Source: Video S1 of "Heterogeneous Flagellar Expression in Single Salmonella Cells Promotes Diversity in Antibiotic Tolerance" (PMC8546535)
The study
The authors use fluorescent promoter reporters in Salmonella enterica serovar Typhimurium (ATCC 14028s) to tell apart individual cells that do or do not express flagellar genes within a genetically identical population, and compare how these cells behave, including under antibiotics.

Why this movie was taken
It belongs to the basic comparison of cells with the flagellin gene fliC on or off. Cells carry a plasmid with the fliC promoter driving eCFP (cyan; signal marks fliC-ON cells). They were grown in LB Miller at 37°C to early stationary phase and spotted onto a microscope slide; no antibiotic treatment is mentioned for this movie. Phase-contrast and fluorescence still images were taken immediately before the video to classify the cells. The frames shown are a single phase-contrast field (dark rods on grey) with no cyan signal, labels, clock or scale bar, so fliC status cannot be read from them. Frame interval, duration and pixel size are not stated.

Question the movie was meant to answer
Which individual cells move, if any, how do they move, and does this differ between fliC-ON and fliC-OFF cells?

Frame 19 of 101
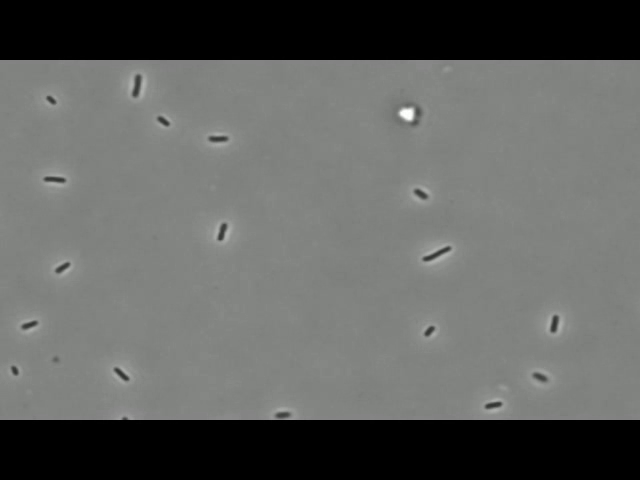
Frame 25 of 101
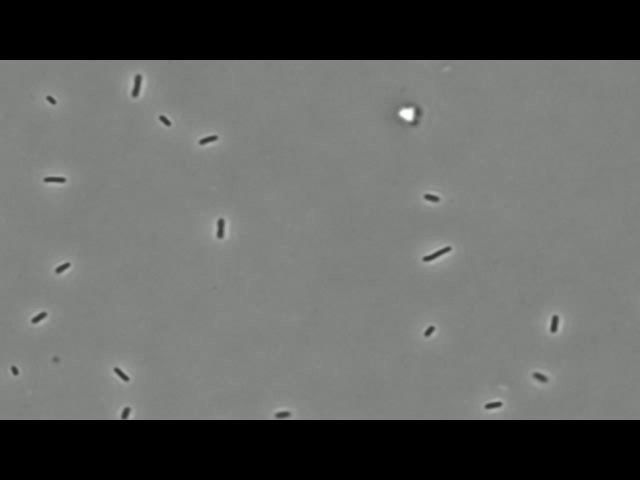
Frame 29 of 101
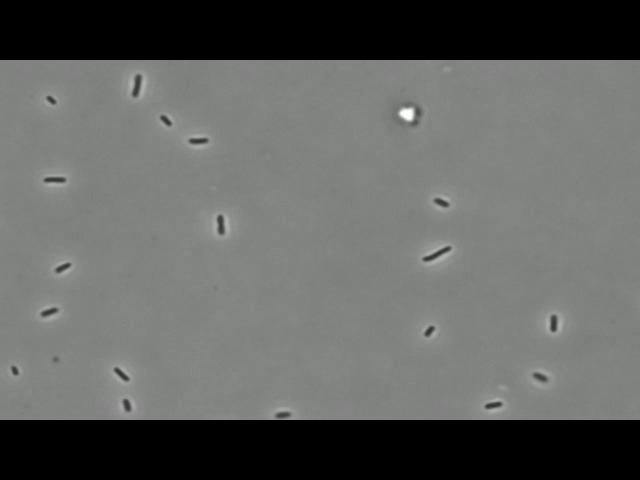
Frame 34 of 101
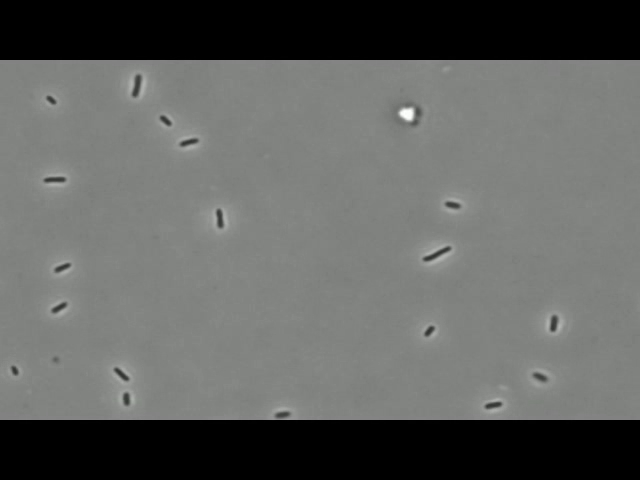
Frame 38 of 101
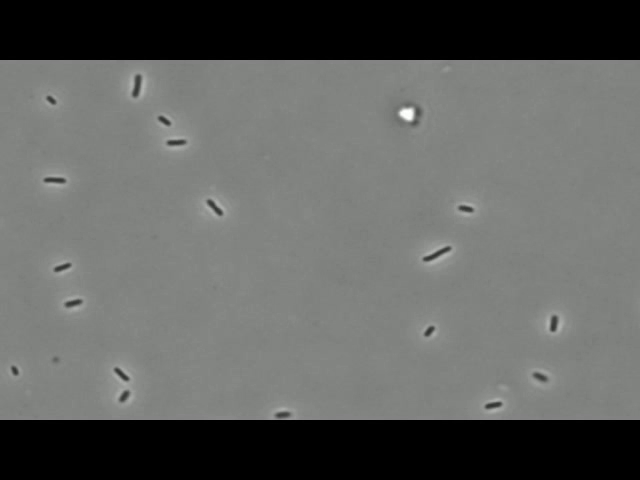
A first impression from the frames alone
A cell makes one short run between two held states, and the same pole is held before and after. Seen: until about frame 19 the rod pivots with its lower pole nearly fixed. It then travels upward along its axis by about 1.5 body lengths, mostly in frames 25-41. In frames 35-38 it matches the steps of the sustained swimmers. Its axis overshoots (about 35-40° over, partly back by frame 41) and travel stops abruptly. Afterwards it turns only about its former lower pole, reaching a net turn of about 160°, and stops turning after about frame 95. Established: peritrichous cells swim with the bundle behind the body, and filaments can stick to glass. Inference: the held pole was the trailing pole during the run, where the bundle would be, so the filaments themselves may be the tether, with release, a short run and re-capture. This would make it a motile flagellin producer that a short clip scores as non-motile, which matters for matching motility to fliC state. A hinged cell pulled by local flow is less likely, because nearby cells did not move with it.

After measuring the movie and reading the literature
Salmonella cell stuck by tail, runs, sticks again
One of 18 Salmonella cells in the field, labelled by the authors as flagellin-producing and highly motile, pivots on one end, moves about one and a half body lengths with that end trailing, then stops and pivots on the same end; what holds it was not seen or tested.

The cause first: what holds this cell was not tested and cannot be from this movie. There is no filament stain, no mutant, no treated glass, and no second case. The sequence occurs in 1 of 18 tracked cells, once.

Within that limit the movement is real. The lower pole of the waisted rod is fixed to under half a pixel in frames 2-19 while the upper pole swings. The cell frees itself over frames 20-25 and moves about 35 px, roughly 1.6-1.7 body lengths, with the formerly held pole trailing. From frame 42 that same pole is fixed at a new place and the body swings about it. Net turn is 154 degrees, steady from frame 93. The movie is squashed vertically and has repeated frames and time gaps; the result survives plausible aspect corrections.

Three swimmers serve as a clock: the cell rises from 0.01 to 0.33, 0.59 and 0.91 of their speed, then drops to zero. It therefore matches them only at the end. The large step at frame 38 is mostly a gap shared by all. Uniform flow is unlikely, since swimmers move in different directions and turning cells end at different angles, although the steady final angle leaves very local flow possible.

The reporter can be read. Fig S2A shows this field just before the video; nine static cells register within 1 px and place the rod on the authors' cell 8, circled fliC-ON and called highly motile, with one pole already about 3 px from the first anchor. So the flagellin-producer inference is supported, and the proposed mis-scoring is contradicted for this cell. Turning about a pole occurs at some time in 4 of 5 circled fliC-ON and 0 of 5 circled fliC-OFF cells, but this is post hoc, intermittent in cell 7, and an uncircled bright rod stays fixed.

Sticky filaments and an adhesive pole remain about equally good. The pivot is at the pole tip, and the same pole would recur by chance half the time. Four other translating cells showed no hold.

Salmonella swimming near surfaces with transient motility-dependent stops is established (PMC3406100). Waisted motile cells (PMC9325389) and flagella-dependent adhesion (PMC7181671) are known. What is left as new is one detail in one cell: which pole was held before and after a run. The other movie cannot test it. This is a sound, small observation of a known kind.

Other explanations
1) Adhesive pole or surface deposit holds the body, flagella only supply thrust: ~37%. For: pivot at the pole tip in both holds. Against: nothing in this movie; published stopping did not need type-1 fimbriae or TTSS-1 (HeLa cells).
2) Motor pause or tumble with no physical hold: ~7%. Against: pole fixed to sub-pixel level while the body turns about it.
3) Hinged or loose cell carried by flow: ~6%. Against: swimmers move in different directions (-201,+37), (+208,+78), (+181,-61) px; final free-pole directions of three turning cells are 208, 144, 260 deg. For: steady final angle; slow start of run; very local flow not excluded.
4) Thermal motion of a freed cell: ~2%. Against: axial, steadily upward run of 33 px against at most 11 px in two other turning cells.
5) Dropped frames, drift or stretch: explain the 37->38 jump and frame 1-2 shift, not the holds or run: ~1%.

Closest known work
Nearest: PMC3406100 (opened): S. Typhimurium near-surface swimming with transient stopping (up to 5 stops per cell) on host cells, motility-dependent, type-1-fimbria- and TTSS-1-independent; near-surface swimming also on glass. Left as new here: only which pole is held, before and after one run, in one cell.
PMC9325389 (opened): waisted motile 'doublet' Salmonella near-surface swimming on glass with more cell adhesion. Same cell type; no pole-held run-stop in passages read.
PMC7181671 (opened): Salmonella flagellar methylation raises filament hydrophobicity and flagella-dependent adhesion; cites flagella adhesion to abiotic surfaces (Friedlander 2015, not opened). Population assays, no single-cell pole tracking.
PMC8755817 (opened): E. coli landing and adhesion trajectories; no pole-held run-stop in passages read.
PMC5491521 (not opened, abstract): bacteria held on glass by reversible tethers that detach and re-attach.

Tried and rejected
Flow with a common vane direction; drift (only the frame 1-2 shift); frame timing (explains the 37->38 step). Search for a second hold-run-hold among all tracks: none, 1 of 18. Body length rises ~10% at release at any aspect (20.2 to 22.2 px), possibly a tilted body lying flat, but blur and focus were not separated. Directional turning is not special to this cell: cell 7 also turns with 74% positive steps, while cell 10 does not (50%). Speeds in um/s are not given: no scale or clock.

